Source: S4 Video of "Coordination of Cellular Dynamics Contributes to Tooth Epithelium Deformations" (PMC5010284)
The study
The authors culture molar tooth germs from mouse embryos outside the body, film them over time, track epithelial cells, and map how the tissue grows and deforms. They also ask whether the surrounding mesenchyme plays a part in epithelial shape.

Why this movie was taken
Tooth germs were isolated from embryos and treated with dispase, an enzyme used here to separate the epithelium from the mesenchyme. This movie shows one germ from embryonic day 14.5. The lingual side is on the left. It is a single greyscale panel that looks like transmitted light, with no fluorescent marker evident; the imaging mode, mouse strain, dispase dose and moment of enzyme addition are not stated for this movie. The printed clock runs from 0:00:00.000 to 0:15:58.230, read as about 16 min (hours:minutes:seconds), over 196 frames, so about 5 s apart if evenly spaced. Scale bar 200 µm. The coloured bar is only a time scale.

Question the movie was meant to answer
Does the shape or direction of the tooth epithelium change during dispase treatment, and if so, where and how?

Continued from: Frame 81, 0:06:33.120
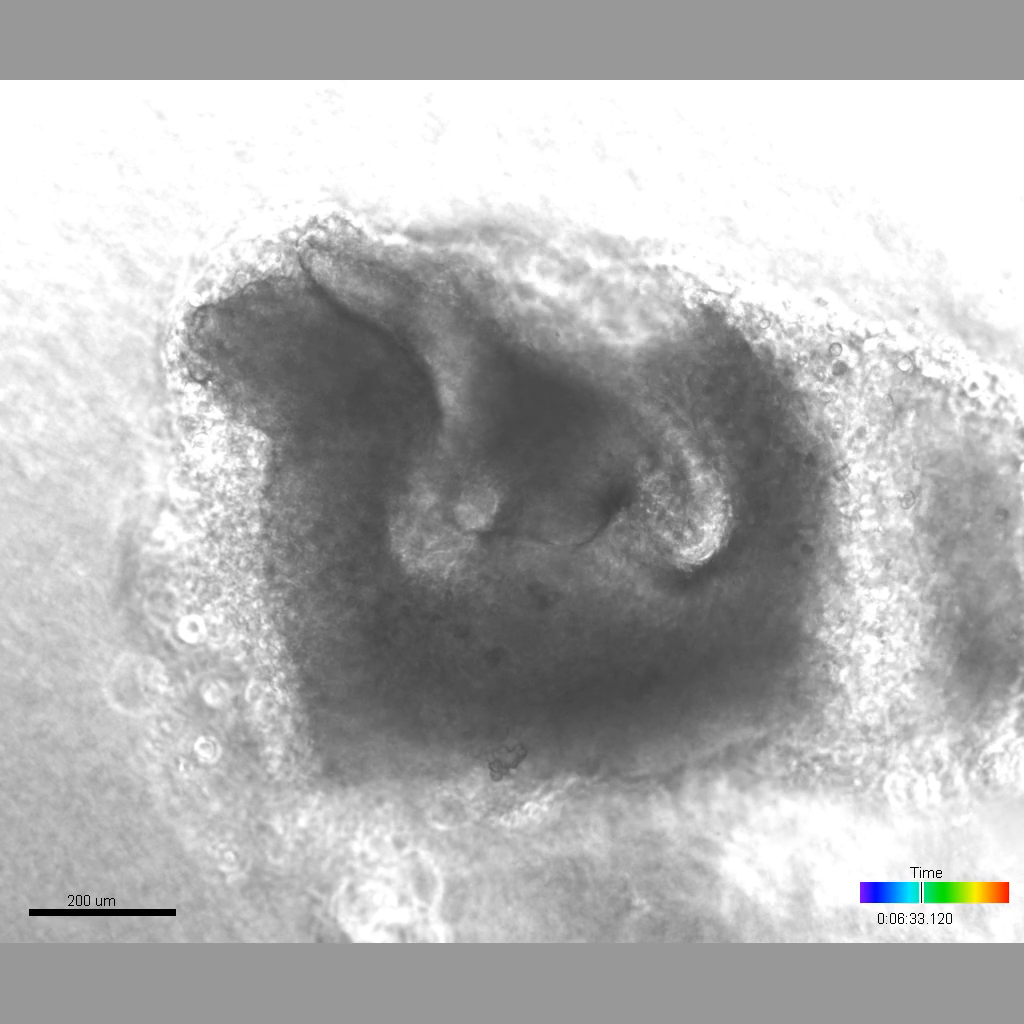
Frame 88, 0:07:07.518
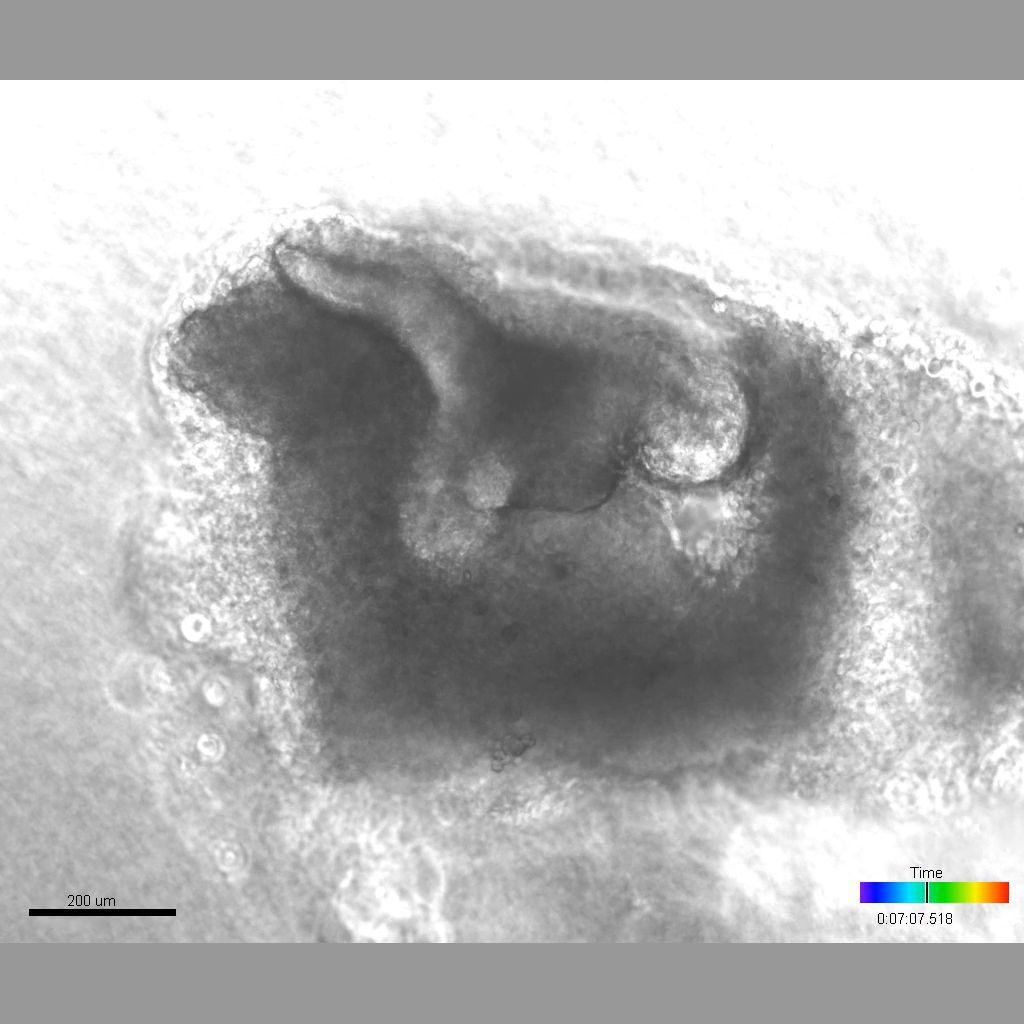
The buccal cervical loop now pulls out of its mesenchymal bed, the first clear separation of the two tissues. It accelerates from about 2 to over 4 µm/s at around 6:55, then slows to about 3 µm/s, rising roughly 115 µm toward the oral side. Specks in the papilla rise only 33–45 µm, so at least 70 µm is true slip. The outer buccal mesenchyme goes the other way, sinking about 50 µm and splaying outward, so the loop and its outer bed part in opposite directions. A pale pocket lined with granular cells opens beneath the loop, probably its vacated mould, with a bright strand that may be residual matrix.

Dispase has probably cut the last basement membrane attachments here, while cell–cell adhesion keeps the loop rounded and cohesive. The buccal arm swings up into the earlier notch, so the epithelium is bending orally. The loop outruns the papilla and leaves a gap, so intrinsic epithelial bending seems likelier than squeezing from below, though the rising papilla or attached oral-side tissue may add to it.

The lingual loop rises about 25 µm, shifts buccally with the papilla and stays embedded. A dark seam broadens along the lingual lamina and upper arm, so the border there may be loosening too, but detachment is strongly asymmetric.

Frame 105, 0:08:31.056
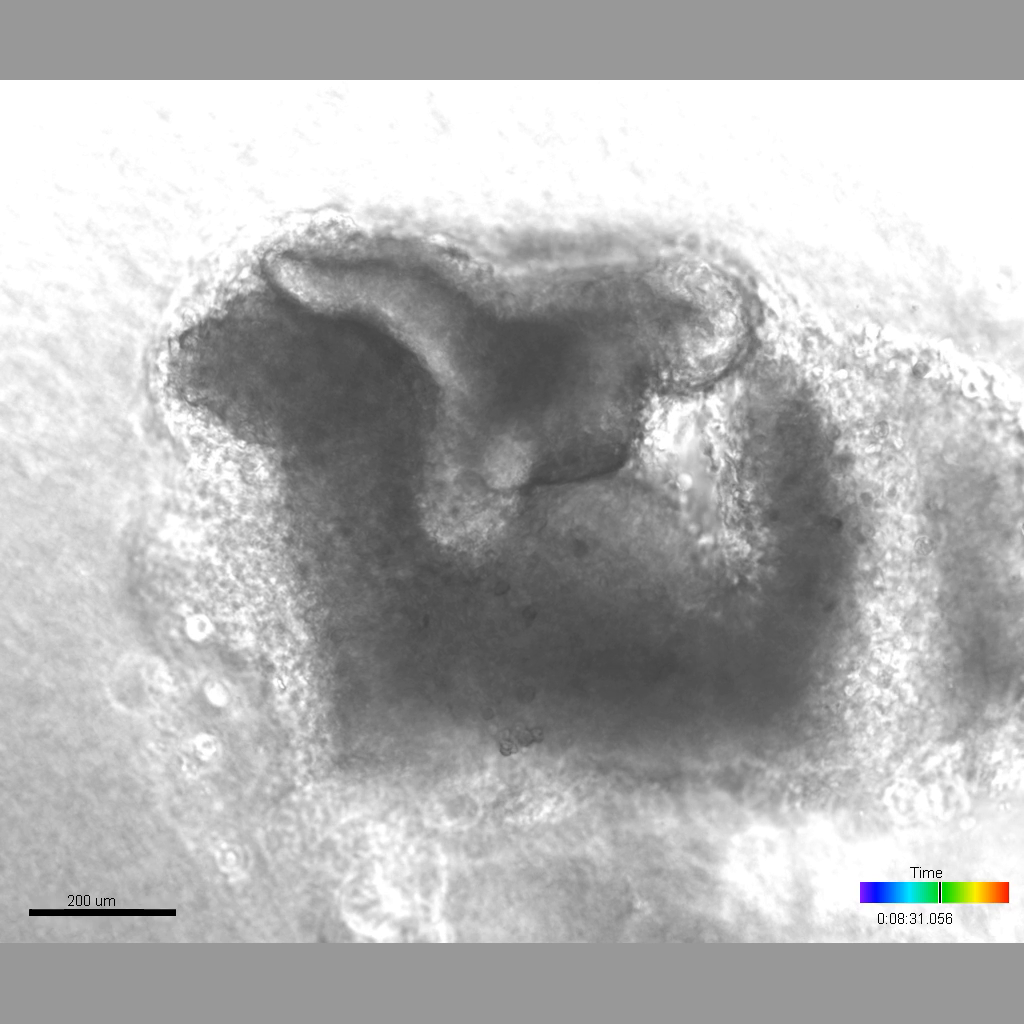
The buccal side of the epithelium completes most of its release and starts to settle. Its cervical loop rises another 130 µm or so toward the oral side, slowing smoothly from about 3 µm/s to 1 µm/s near 8:00 and about 0.6 µm/s by the end. The arm now lies nearly horizontal, with its tip still rounded and curled. Fast motion with a decaying tail fits viscoelastic relaxation of stored stress, and is far too quick for growth.

The vacated pocket lengthens instead of closing. The strand in it breaks into bead-like pieces, probably residual matrix and loosened cells. The outer buccal mesenchyme sinks about 30 µm away from the oral side and the lingual shoulder sinks about 15–20 µm, while the papilla between them rises about 35 µm. Flanks falling on both sides of a rising centre means that the mesenchyme is arching and splaying open, not that the explant is turning in its plane. The two tissues had therefore probably held each other under load; pull from oral-side tissue may contribute.

The lingual loop shifts about 30 µm buccally with the papilla, so it is carried along, still attached. The dark seam beside the lingual lamina and upper arm keeps broadening.

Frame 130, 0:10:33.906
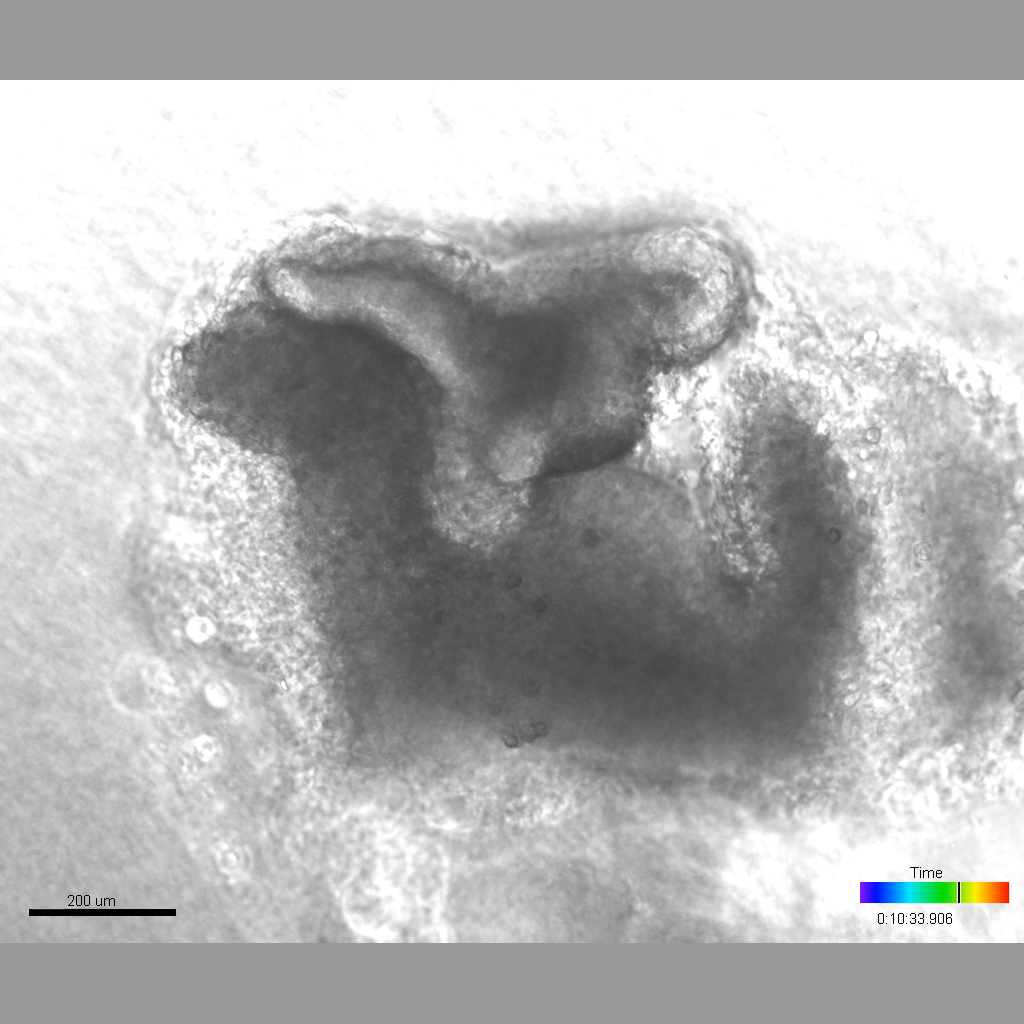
The freed buccal epithelium keeps unbending, now by slow creep. Its cervical loop rises another 35–45 µm toward the oral side, about a tenth of its peak speed. The papilla rises only about 10–15 µm, so some of this is true epithelial bending. The buccal arm now tilts past horizontal and makes a shallow V with the lingual side, so the earlier slowing was not an end point. This fits a viscous tail of stress relaxation, with dispase probably still cutting residual attachments.

The inner epithelium lifts further along its buccal edge, exposing more of a smooth, domed papilla. The outer buccal mesenchyme sinks by about 15 µm as the papilla shifts buccally, so the pocket between them narrows. The lingual shoulder also sinks about 15 µm, so the mesenchyme is still splaying on both flanks as it relaxes. The pocket wall frays and rounded cells stand out around it, consistent with matrix loss.

The lingual loop moves about 15–20 µm with the papilla and stays embedded. Nearer the oral side, the lingual lamina slips about 7 µm against the mesenchyme below it, so this border is giving way a little.

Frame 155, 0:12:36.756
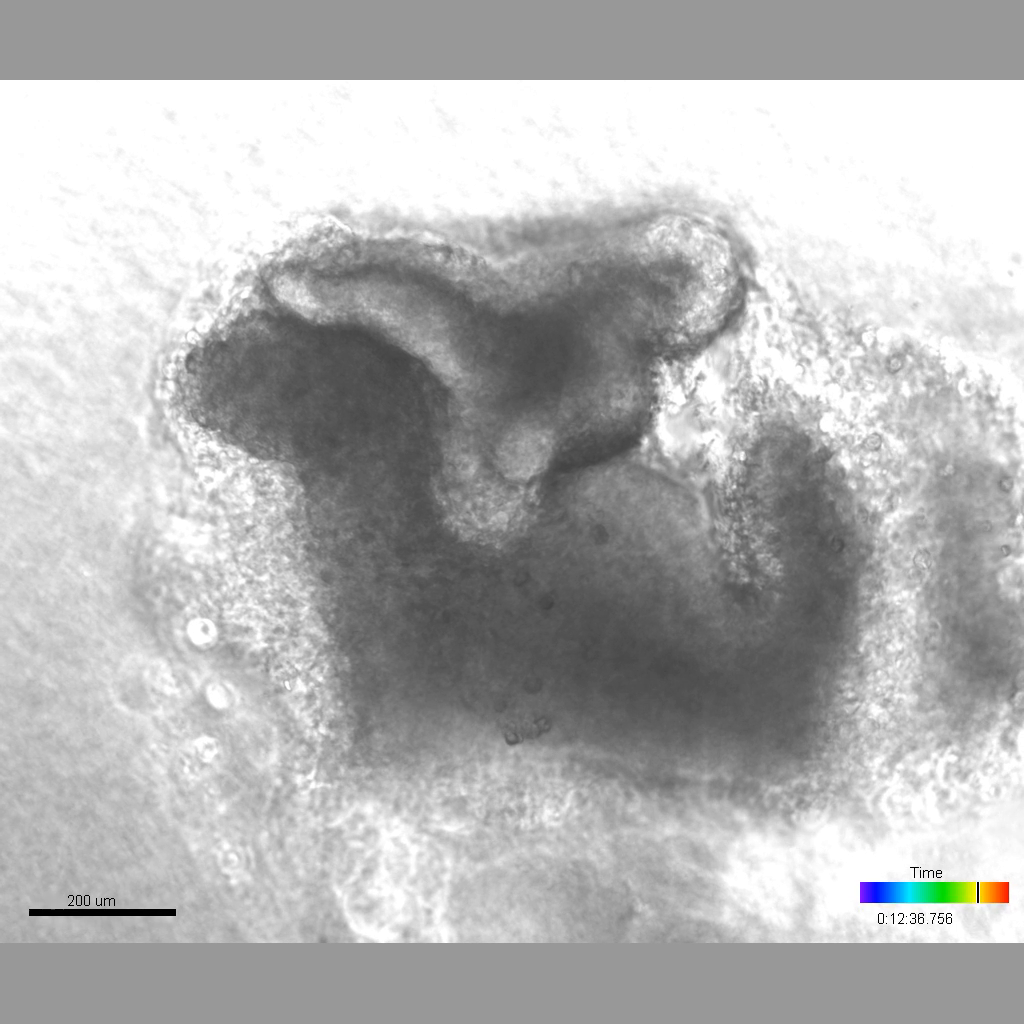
The freed buccal epithelium is approaching a new resting shape. Its cervical loop rises only about another 15 µm toward the oral side, less than half the previous interval's displacement over similar time, with no fresh jump. This declining creep fits the end of stress relaxation. The loop stays rounded and cohesive, and the bend persists without mesenchyme beneath it, so the tissue shows no tendency to return to its former cap curvature.

The mesenchyme is still relaxing. The papilla and the embedded lingual loop shift together by about 10–15 µm buccally, while the outer buccal mesenchyme sinks roughly 15 µm away from the oral side and the lingual shoulder about 10 µm. The pocket therefore narrows between the papilla and the buccal mesenchyme, and loosened cells fringe its rim, probably because dispase is still weakening the matrix.

The lingual loop still shows no clear slip; beside it only the lamina nearer the oral side creeps slightly against its mesenchyme. Residual attachment probably holds the loop, although uneven enzyme access could explain the asymmetry as well as any intrinsic difference.

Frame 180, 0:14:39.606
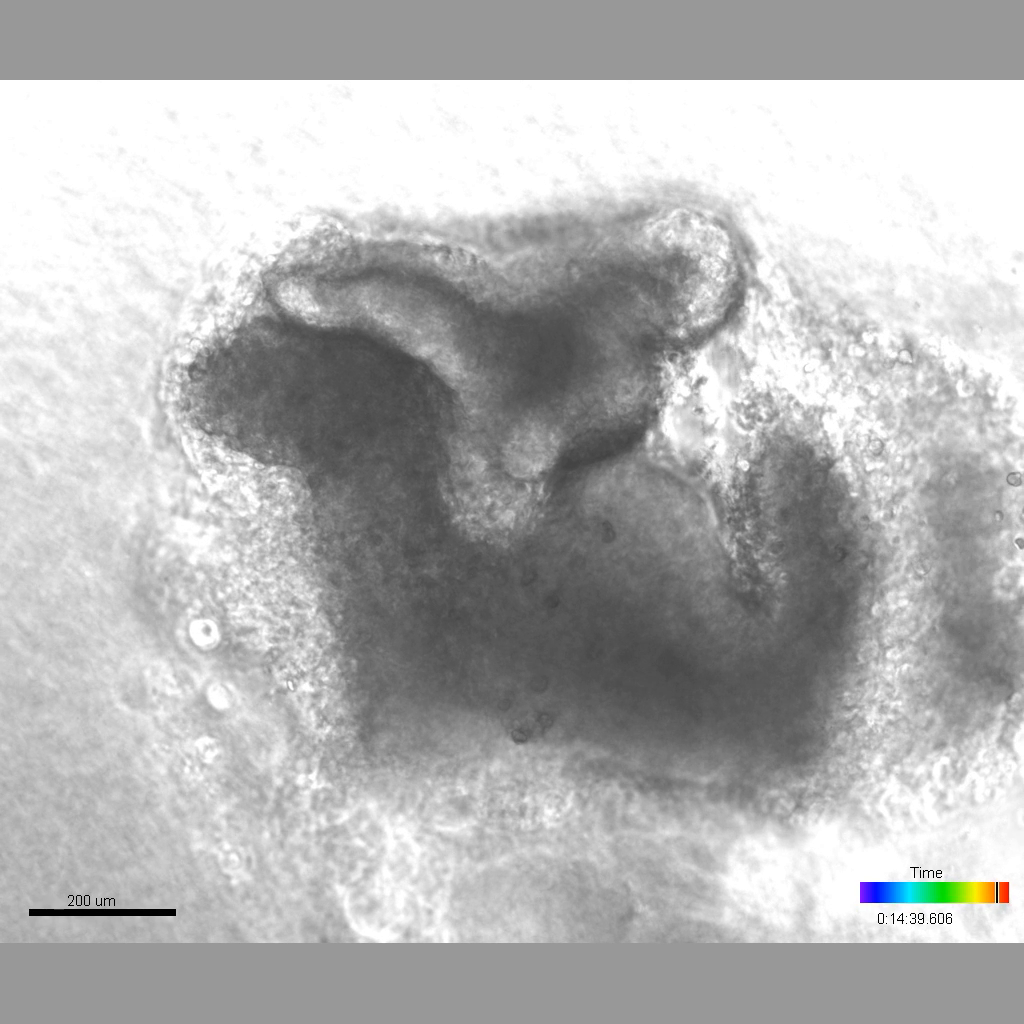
The freed buccal epithelium has almost reached its new resting shape. Its cervical loop rises only about 7–9 µm toward the oral side in two minutes, while staying rounded and raised above its empty bed. This extends the slowing relaxation and suggests that little releasable stress remains on this side.

The mesenchyme now moves as much as the epithelium or slightly more. The papilla shifts about 10 µm buccally, while the outer buccal mesenchyme and its dense tip sink roughly 10–14 µm away from the oral side, almost as fast as before. The lingual shoulder sinks by a little less than 10 µm, so both flanks are still slumping or relaxing away from the domed papilla. A clump of rounded cells becomes distinct above the receding buccal tip, probably loosened as dispase digests the matrix.

The lingual loop and the mesenchyme beneath it move about 9 µm buccally with the papilla, so they still travel as one piece. The lingual loop therefore remains attached, without visible slip, and the asymmetry between the two loops persists.

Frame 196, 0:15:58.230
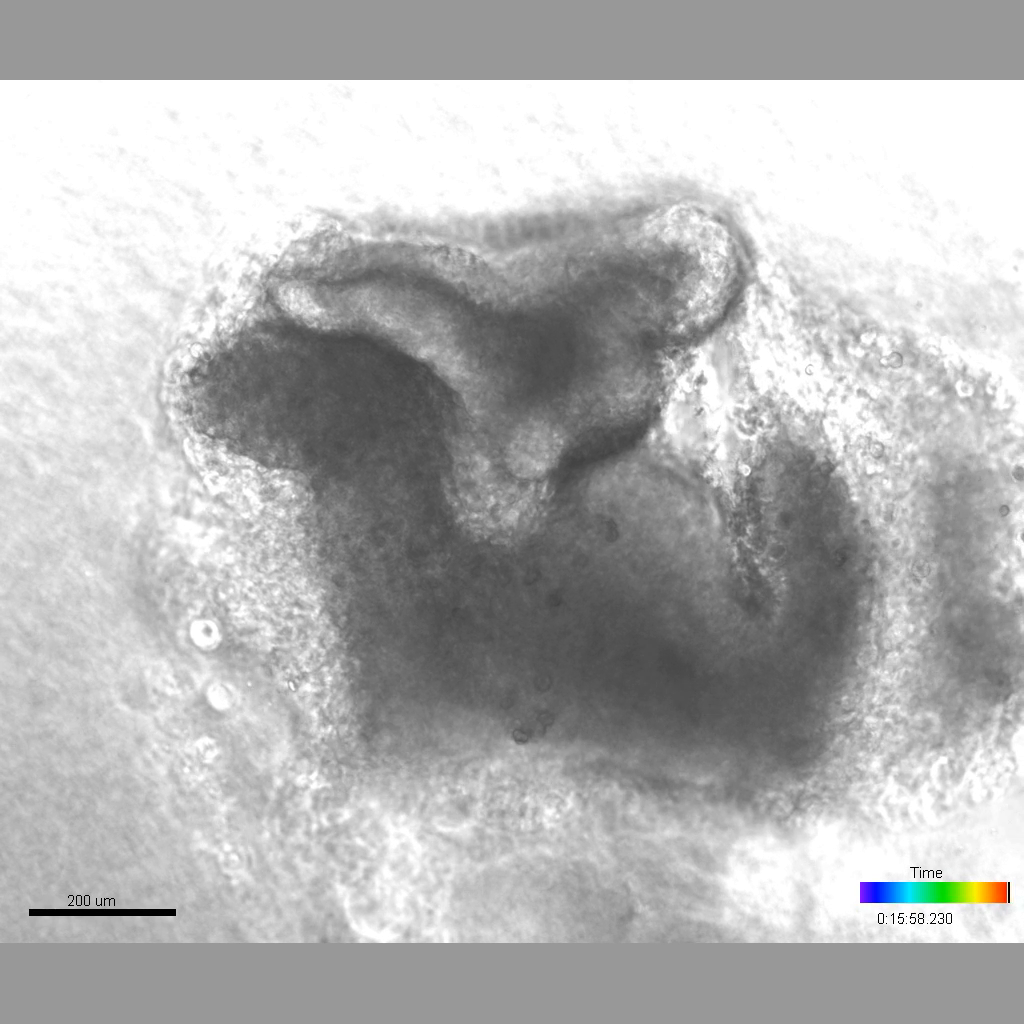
The buccal epithelium has essentially settled. Over the last 79 s its cervical loop stays within a few micrometres of its earlier position, rounded, cohesive and raised above the emptied bed, so the fast release has relaxed to a nearly stable shape. The outer buccal mesenchyme still creeps: its dense tip and nearby cells sink roughly 5–7 µm away from the oral side, leaving a frayed pocket lined with loosened cells, probably because dispase keeps weakening the matrix. The papilla and lingual loop shift buccally by only a few micrometres, and the lingual loop remains seated on its mesenchyme.

By the end, the buccal arm has swung from pointing toward the papilla to tilting orally, without recovering its cap curvature. This supports mesenchymal attachment holding the epithelium bent against stored stress. The source of that stress remains unresolved, as does whether the lingual side differs intrinsically or simply stayed attached. One germ without an untreated control cannot separate these possibilities.

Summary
In this cap-stage germ, the epithelium is bound through basement membrane to the mesenchyme it encloses. Dispase probably loosens that bond gradually, so stored stress is released unevenly.

From 0:00 to about 5:50 the germ only creeps: the loops and papilla shift together and the buccal arm bows slightly. At about 5:55 the buccal mesenchyme beside the neck gives way. The buccal cervical loop then pulls out of its bed and swings orally, fastest at about 4 µm/s near 6:55, slowing to 1 µm/s by 8:00 and to a nearly stable position by 14:40–15:58. It rises roughly 375 µm overall, about 230 µm relative to the papilla. Untreated germs in this study reshape over hours to days, so this is far too fast for growth.

The mesenchyme deforms as well. The papilla rises about 140 µm and domes, while the outer buccal mesenchyme sinks about 155–175 µm and the lingual shoulder about 90 µm. Centre up and both flanks down is arching open; turning of the explant in its plane is under 3°. The lingual loop stays seated and is carried 125–135 µm buccally with the papilla, though it rises less. Its arm reorients from slanting lingually to slanting buccally, and a dark seam opens beside the lingual lamina.

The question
Yes: both shape and direction change. The buccal arm turns from pointing toward the papilla (0:00, 2:42) to arching (6:33), then tilting orally (10:34, 15:58), opening the cap into an asymmetric V. The lingual arm also changes direction, but its loop does not visibly detach. In the study's untreated cultures, by contrast, the loops keep pointing toward and growing around the papilla over days.

The movie answers where and how clearly for this germ. It answers why only partly. Loss of mesenchymal support coincides with unbending, consistent with mesenchyme holding the epithelium in its cap shape. A later paper discussing mesenchyme-removal experiments, including work from 2016, reads the outward-springing loops the same way (PMC6761786). The source of stress remains uncertain, and there is no matched untreated germ, replicate or known time of enzyme addition.

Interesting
1. The buccal loop detaches while the lingual loop stays seated and only the lingual lamina loosens a little. This could reflect different adhesion, stored stress or enzyme access. The difference is clear here; its cause is uncertain. Replicate germs, reversed orientation and staining for laminin and collagen IV during digestion would test it.

2. The buccal loop stays rounded and curled while its arm unbends (10:34–15:58). The tip may hold its own shape through cell packing or actomyosin, whereas the arm's direction depends on attachment. The later paper likewise notes that removing mesenchyme reorients the loops without relaxing them, and proposes basal constriction in the inner epithelium as one bending force (PMC6761786). I am moderately confident, since only one focal plane is seen. Blebbistatin treatment, laser cuts and three-dimensional membrane imaging would help.

3. The papilla domes toward the oral side while the mesenchyme on both flanks falls away, opposite to the buccal loop. The mesenchyme may have formed a stressed ring around the cap that sprang open once its oral edge parted, or the unbending arm may have levered it outward. The movement is clear; the mechanical reading is tentative because both tissues start within about 10 s and digestion continues. Cutting the mesenchymal ring without enzyme, and indentation mapping, would test it.

